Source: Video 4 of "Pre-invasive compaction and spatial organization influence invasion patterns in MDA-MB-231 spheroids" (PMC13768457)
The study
The authors grow multicellular spheroids of the human triple-negative breast cancer line MDA-MB-231 in round-bottom ultra-low attachment 96-well plates (3,000 cells per well, 72 h in a spheroid formation matrix). They then film them with or without an added Invasion Matrix, a gel of basement membrane extract and collagen, following the cells and the extracellular matrix (ECM) around them.

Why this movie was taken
It is part of the description of how matrix and cells behave in different regions around one spheroid. It appears to be a spheroid with Invasion Matrix, though the caption does not say so. Label-free phase contrast, 4x objective, 37 °C, 5% CO2; no fluorescent markers. Single panel. The red and yellow arrows were added by the authors to point out matrix-associated landmarks or regions (landmarks are high-contrast fibre intersections or matrix granules); a yellow circle seen later is not explained. Images 119 min apart, shown at 1 image per second, so many file frames are repeats. No clock is printed. Scale bar 500 µm.

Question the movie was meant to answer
Does the matrix around the spheroid move, and how does any movement in different regions relate to what the cells nearby are doing?

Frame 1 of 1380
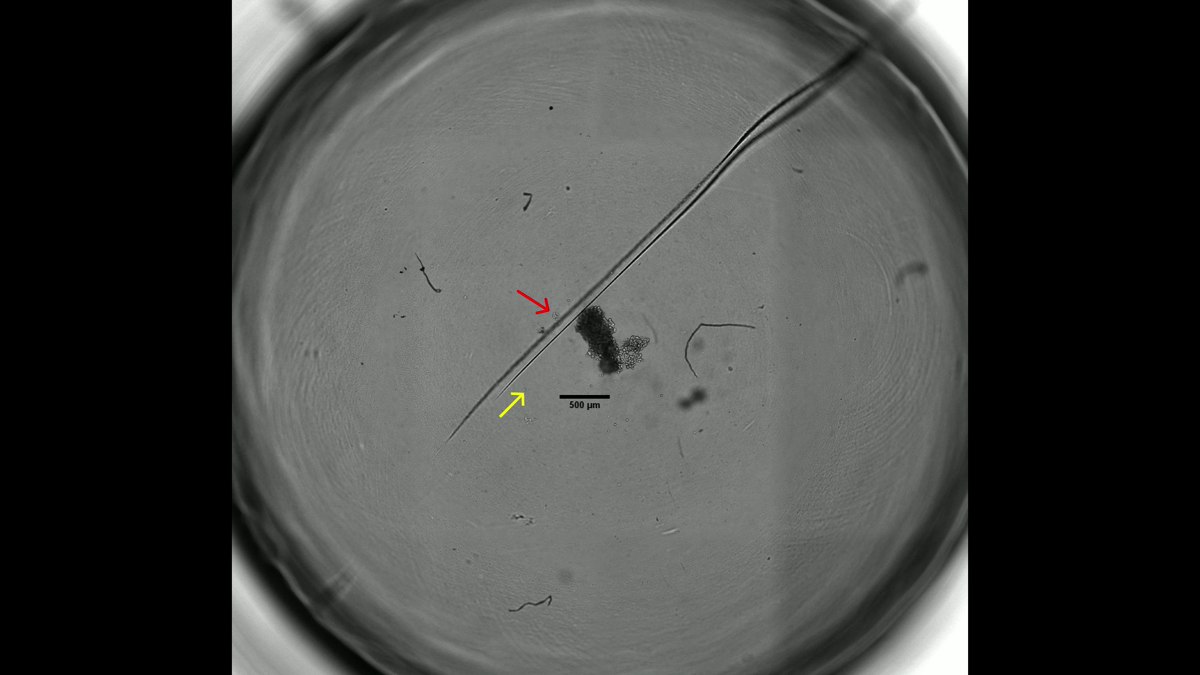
The system is a cluster of MDA-MB-231 cells, apparently embedded in a gel of basement membrane extract and collagen that fills the well. This mesenchymal-like line makes little E- or P-cadherin, so its aggregates are known to hold together loosely (PMC13116449). Here the cells have formed an elongated body roughly 750 µm long, too dense to transmit much light, with a looser patch of individually visible round cells on one flank. That patch has probably failed to compact or has come loose during handling. A smaller dark clump lies out of focus, below a curved fibre facing the flank.

In collagen gels generally, spheroids can contract the fibre network, realign it and so ease invasion (PMC7192581), and the gel can move before cells arrive. The film tests this by following landmarks: at the red arrow, a round granule just across a long paired line from the body, with a darker granule close by; at the yellow arrow, a faint granule roughly 700 µm from the body.

At this point invasion is not evident: the edge cells look rounded, and I see no spindle-shaped cells or strands entering the gel. The paired line, running from the well wall past the spheroid, may be a fold in the gel or a scratch in the plastic. If it belongs to the plastic, its stillness would say nothing about traction, so the granules are the better test.

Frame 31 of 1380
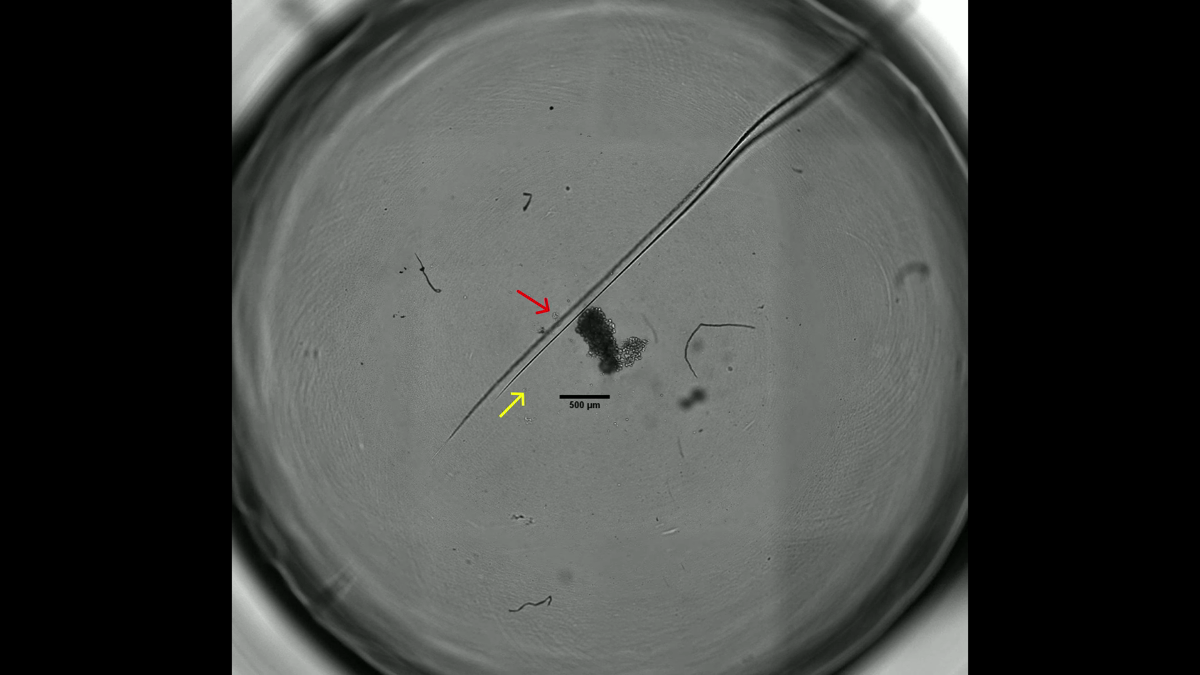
Over what is probably a single 119 min imaging step, the cells begin to rearrange within their cluster while the surrounding matrix stays put. The loose patch on the flank draws in slightly: its outer edge sits roughly 30 µm closer to the dense body, and its round cells change their packing. The tip of the body nearest the crease also recedes a little.

The likely cause is cells re-forming contacts and pulling on their neighbours, through integrin-bound matrix and whatever weak cell–cell adhesion they have. Settling of a loose patch or a small tilt could look the same, and one step cannot separate these.

The crease, the matrix at both arrows and the distant fibres hold position, so any traction is not yet visibly displacing the gel at this resolution. The cells still look round, with no protrusions into the matrix, which fits cells that have not yet spread or polarised after embedding.

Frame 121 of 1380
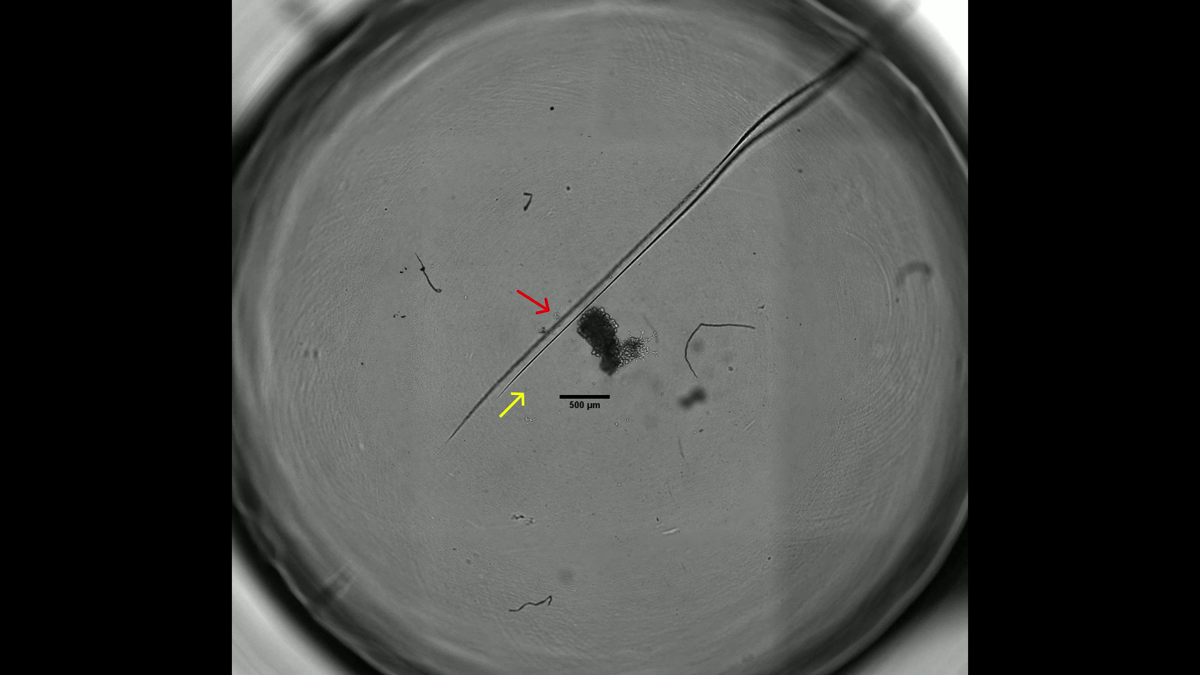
The loose flank patch now seems to be doing two things at once: its inner part packs into a denser mass against the body, while cells at its outer margin begin to disperse. Over three imaging steps (about 6 h), the large round outlines there give way to a dark core fringed by fine, irregular elements. The fringe first shows at about 4 h and lengthens at each step, reaching roughly 100 µm beyond the earlier edge and reversing its slight retreat.

The fringe probably consists of single cells or protrusions entering the gel, made easier by weak cell–cell adhesion, with actin-driven protrusion and integrin grip moving them outward. Shed fragments of dying cells could look similar at 4x, but stepwise, one-way lengthening favours invasion.

The dense body keeps its overall form, though its margin looks more knobbly, suggesting rearrangement there too. The matrix hardly moves: relative to fixed specks, the curved fibre and the granules at the red arrow have shifted only about 5 µm toward the body, and the yellow-arrow granule not at all. A small granule below the flank has moved about 10 µm closer. These shifts are close to the limit of what can be followed here, but they may mark the start of a weak pull, so dispersal begins before any large deformation of the gel.

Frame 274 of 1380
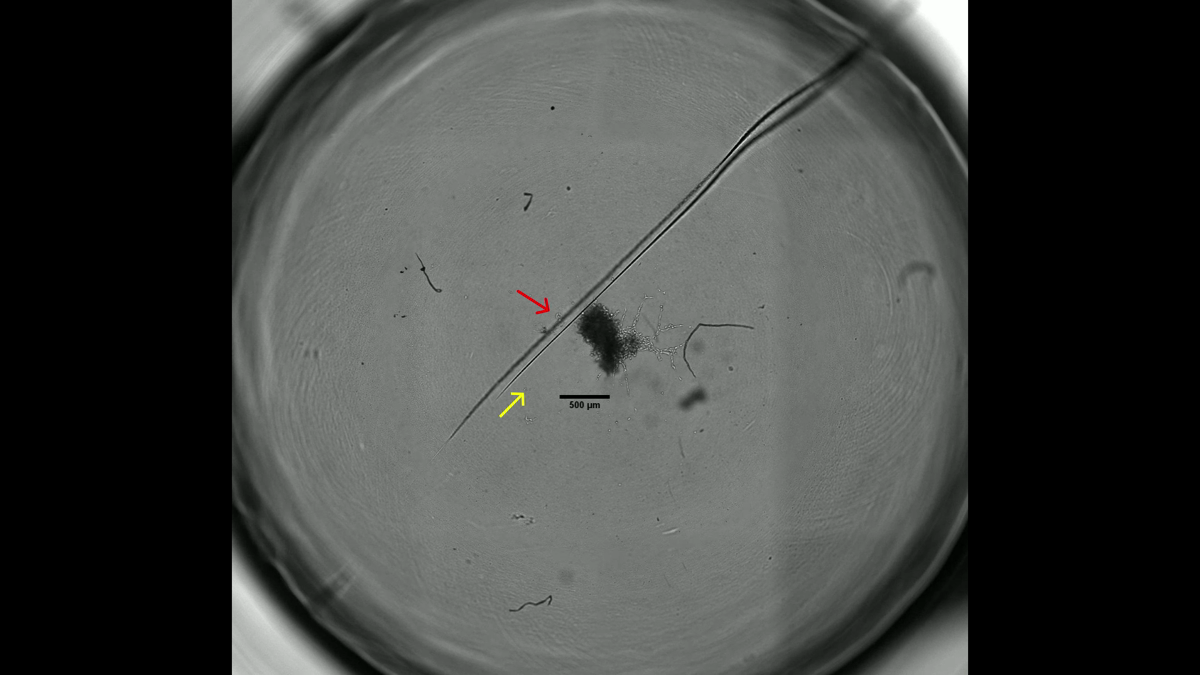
The flank patch has become a clear invasion front: over about 10 h, MDA-MB-231 cells stream from it as thin, branching strands that advance roughly 300 µm farther into the gel. This sustained outward growth supports the earlier invasion reading over shed debris. The beaded strands look like cells travelling in files, probably with leaders pulling on fibres and opening tracks by proteolysis that followers reuse, needing little stable cell–cell adhesion.

The dense body loosens more slowly, its margin turning fuzzy with short projections. Its lower end, close to the flank, already sends out a faint file about 300 µm long, but no comparable strands enter the gel on the crease side. Looser packing may have given the flank cells a head start; local matrix structure could also bias them.

The matrix has begun to creep inward. The curved fibre, which the strands have not quite reached, sits about 15–20 µm nearer the flank than at the start, while a fixed granule just beyond it has not moved. At the red arrow the round granule has crept about 13 µm toward the body, and below the body a small granule has moved about 20 µm closer although the nearest cells are still more than 200 µm away. So some pull already reaches matrix ahead of the cells. The yellow-arrow granule, farther off, is still.

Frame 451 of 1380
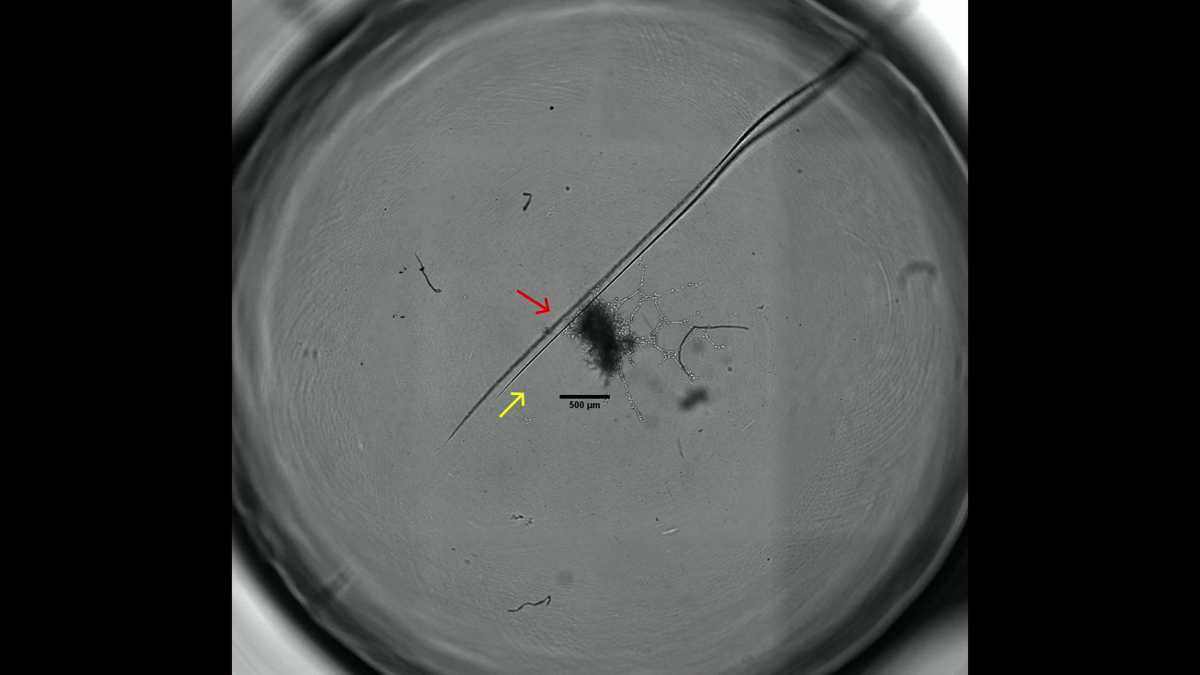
The invading cells now pull hard on the matrix they touch. Over about 12 h the curved fibre ahead of the flank shifts roughly 45 µm toward the spheroid, while distant fibres and granules stay within a few µm once drift is removed. The movement is not even: the fibre goes fastest, about 6 µm per hour, at around 22–26 h, just after strand tips reach its bend and its lower end, and slows afterwards. That timing strengthens the case for direct traction by cells along it, although pull through the surrounding gel could add to it.

Meanwhile, the flank strands thicken and join into an open network, and one branch continues past the fibre. Tension between neighbouring strands could align collagen into shared tracks, though collagen itself is not resolved.

The dense body has also become invasive: short spikes now cover much of its margin, and the file from its lower end is longer and denser. The crease side is not quiet either. The red-arrow granule creeps about 30 µm inward in all and slips behind the crease line at about 26 h, with the darker granule beside it following by about 30 h, while the crease itself stays put. The crease therefore probably lies at another depth or on the plastic, and the gel slides past it. At about 26–28 h the first small, separate cells appear beyond the crease near the body's upper end.

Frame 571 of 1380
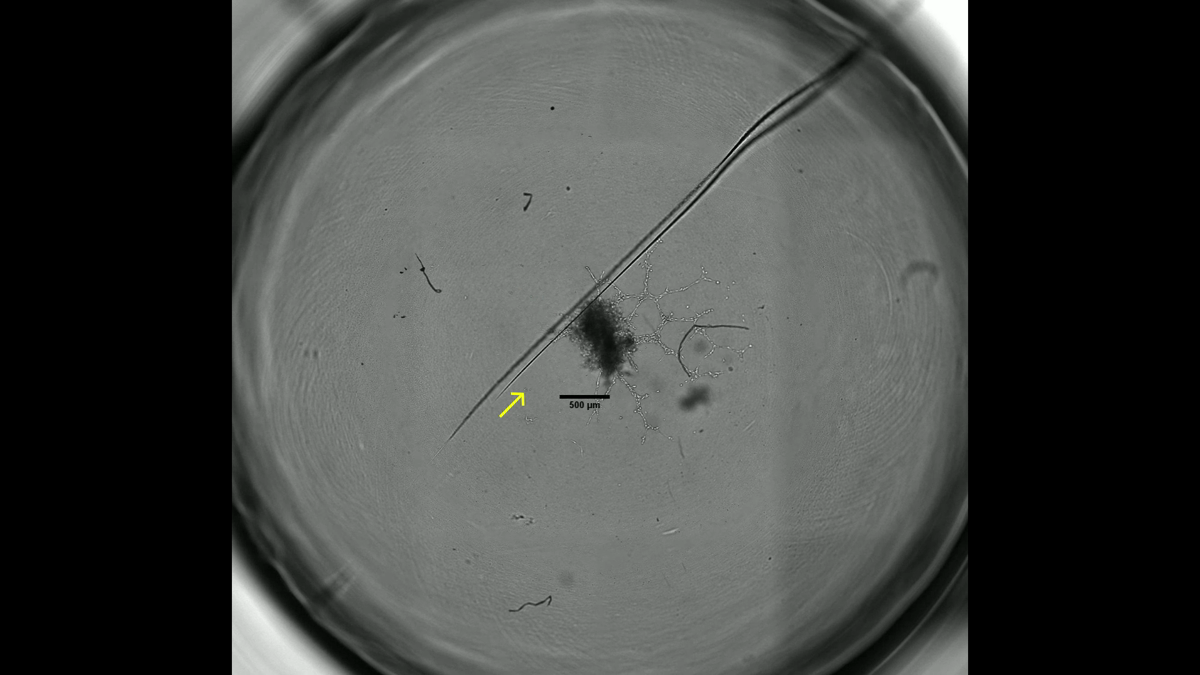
Invasion keeps its pace while the pull on the curved fibre slackens. Over about 8 h the MDA-MB-231 strands keep lengthening and branching, yet the fibre that had been drawn inward moves only about 10 µm. Cells have now spread into the gel beyond it, so pulls from either side may partly balance; the gel near the flank may also have reached its stretch limit, or proteolysis may have softened its links to the fibre. Matrix movement has not stopped everywhere: small granules below the body, near the growing lower strand, are still drawn about 20 µm closer. Distant fibres and granules stay fixed, and the yellow-arrow granule has barely moved.

The file from the body's lower end has become a branching strand, and a few isolated cells lie near the outer tips, consistent with weak cell–cell adhesion.

The crease side is now joining in: the few cells seen beyond the crease near the body's upper end have been followed by a short continuous strand, so the crease is not a complete barrier, although cells may be passing above or below it. The granules at the red arrow are no longer visible, having been drawn behind the crease line toward the body, and the arrow is gone. Around the dense body, the spiky margin broadens into a granular halo, probably as more cells loosen from the core.

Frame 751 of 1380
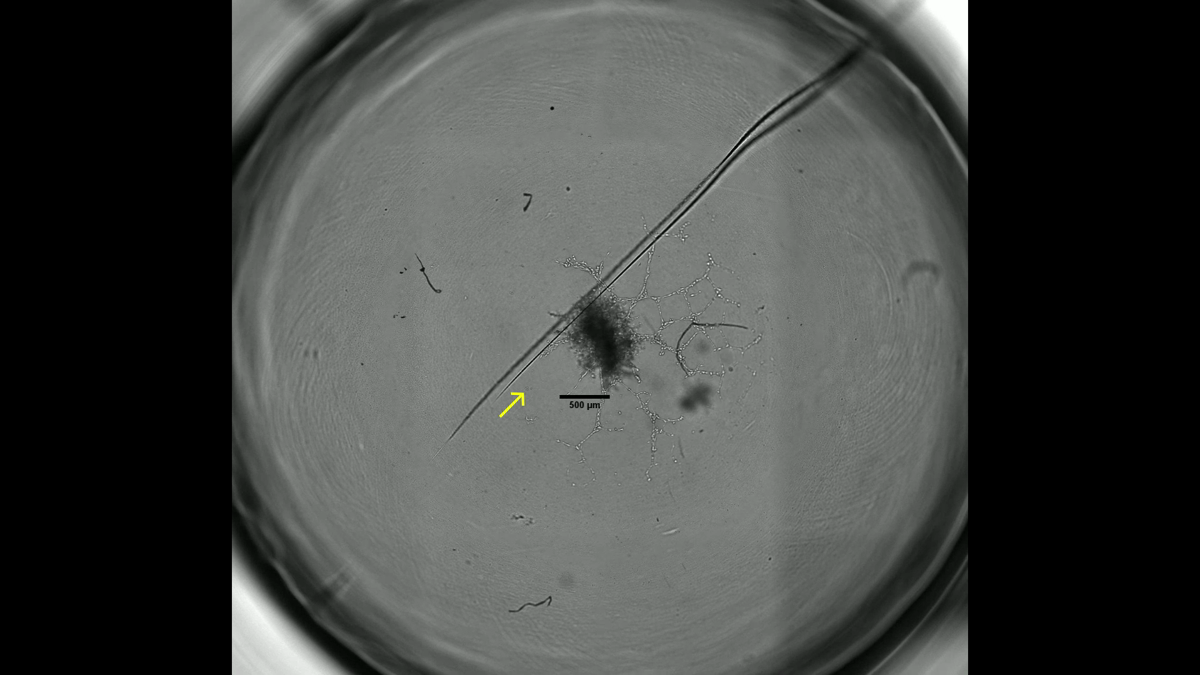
Invasion has become nearly all-round: over about 12 h the MDA-MB-231 cells open new routes from the body's lower end and across the crease, while the matrix keeps creeping slowly inward. The lower strand advances roughly 400 µm, and a second one beside it extends quickly and forks, with separate cells ahead of its tips. Growth by division alone is unlikely to be this fast and directional; migration along opened or aligned tracks fits better, although some cells may have moved into focus.

On the crease side, the short strand becomes a branched, cell-rich arm, and flank cells also appear beyond the crease farther along. The crease keeps its shape, so cells probably pass over or under it rather than displacing it. A small tuft of cells also grows from the body along its near side, in the direction of the yellow arrow.

The curved fibre shifts about 30 µm, now partly sideways along the flank, as cells gather where strands meet it. The yellow-arrow granule has begun to move too, by perhaps 15 µm toward the body in this interval, with no resolved cells next to it. Both shifts are slow compared with cell advance, so most pulls probably stay local or oppose one another. The core remains dense inside its widening halo, so many cells have yet to leave.

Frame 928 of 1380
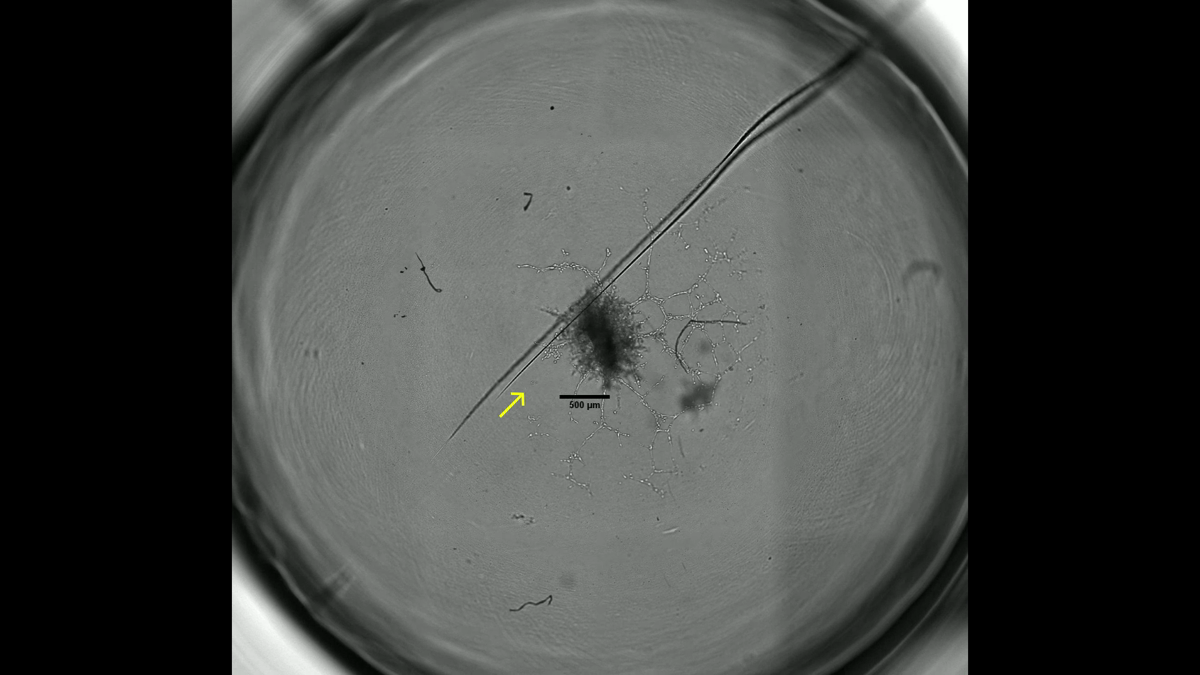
The matrix at the yellow arrow is now being drawn toward the body, the fastest movement it has shown. Over about 10 h its granule shifts roughly 70 µm inward, after creeping only about 25 µm in the previous 50 h. It heads for the tuft of cells growing between the crease and the body, whose edge is still some 250–300 µm away, and no cells are resolved in between. The likely cause is contractile cells in that tuft and the halo behind it, pulling through gel fibres, although the force itself is not measured. A bright granule group farther out moves only about 15 µm, so the pull fades with distance.

The MDA-MB-231 cells also extend and interconnect their network. The arm across the crease advances roughly 400 µm and sends out a side branch, and flank cells beyond the crease reach about 300 µm farther. The lower strands gain only around 100 µm at their tips but fork sideways, so invasion there is becoming broader rather than deeper. Near the flank, files meet in polygonal loops with straighter links, probably because contractile cells hold tension between junctions and reuse opened tracks.

The curved fibre's bend creeps about 25 µm and its outer free end about 40 µm, suggesting uneven pulling along it. The crease and distant fibres hold position. Small groups of cells appear beyond the arrow, and the core persists, with a fuller spiky halo.

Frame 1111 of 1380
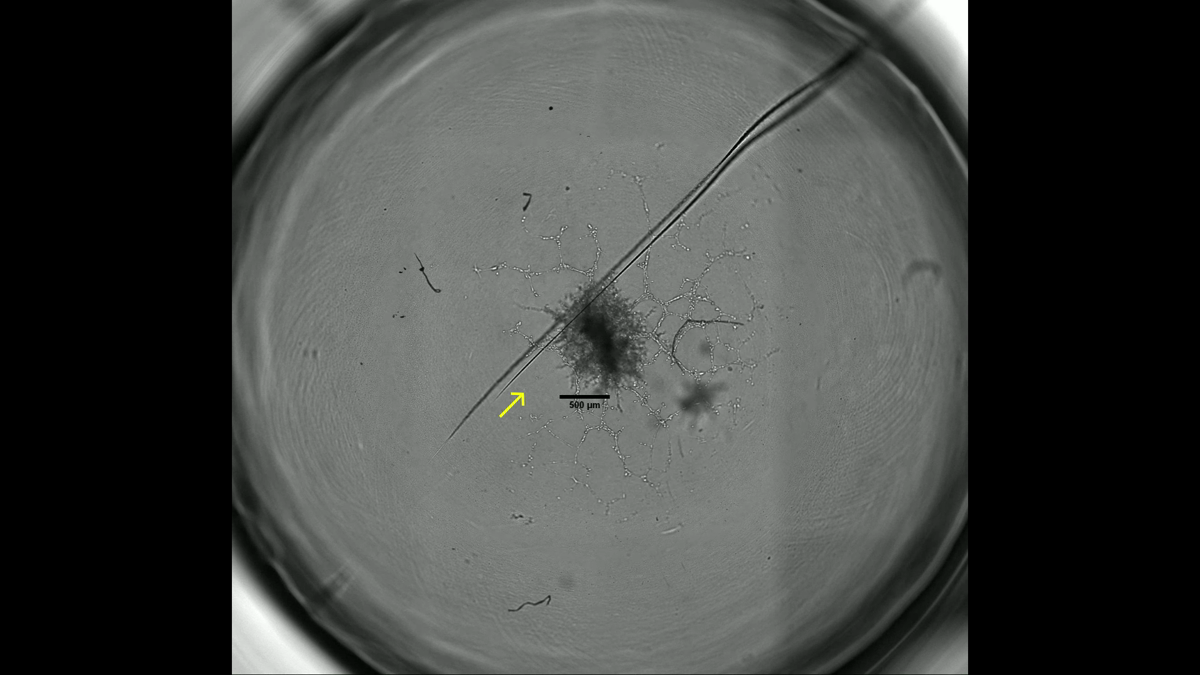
The MDA-MB-231 cells are now both exploring new gel and rewiring their existing network, while the matrix between the yellow arrow and the body is pulled in further and then nearly stops. The arrow's granule gains another 65 µm or so, almost all of it in the first half of this 14 h interval, before slowing sharply. It stops well short of the spiky halo, about 200 µm away, so cells have moved it without visibly reaching it. Gel compacted near the halo may have stiffened, or pulls from cells on other sides may now balance; neither is measured.

The arm across the crease gains another 400 µm or so and branches until cells lie just short of the small hooked fibre, which has not moved. A separate file now crosses the crease nearer the arrow. Below the body, strands change route and branching pattern while their tips gain only modestly. Cells probably leave some links and reinforce others, since weak adhesion makes files easy to break and re-form. As cells pass the granule group beyond the arrow, it shifts about 30 µm inward.

Cells trace the curved fibre's lower end and close a loop there, perhaps using it as a guide, and the fibre creeps about 20–25 µm farther inward.

The blurred clump becomes more star-shaped, suggesting an out-of-focus cell cluster that is itself invading. The main body's spiky halo widens around a persistent core.

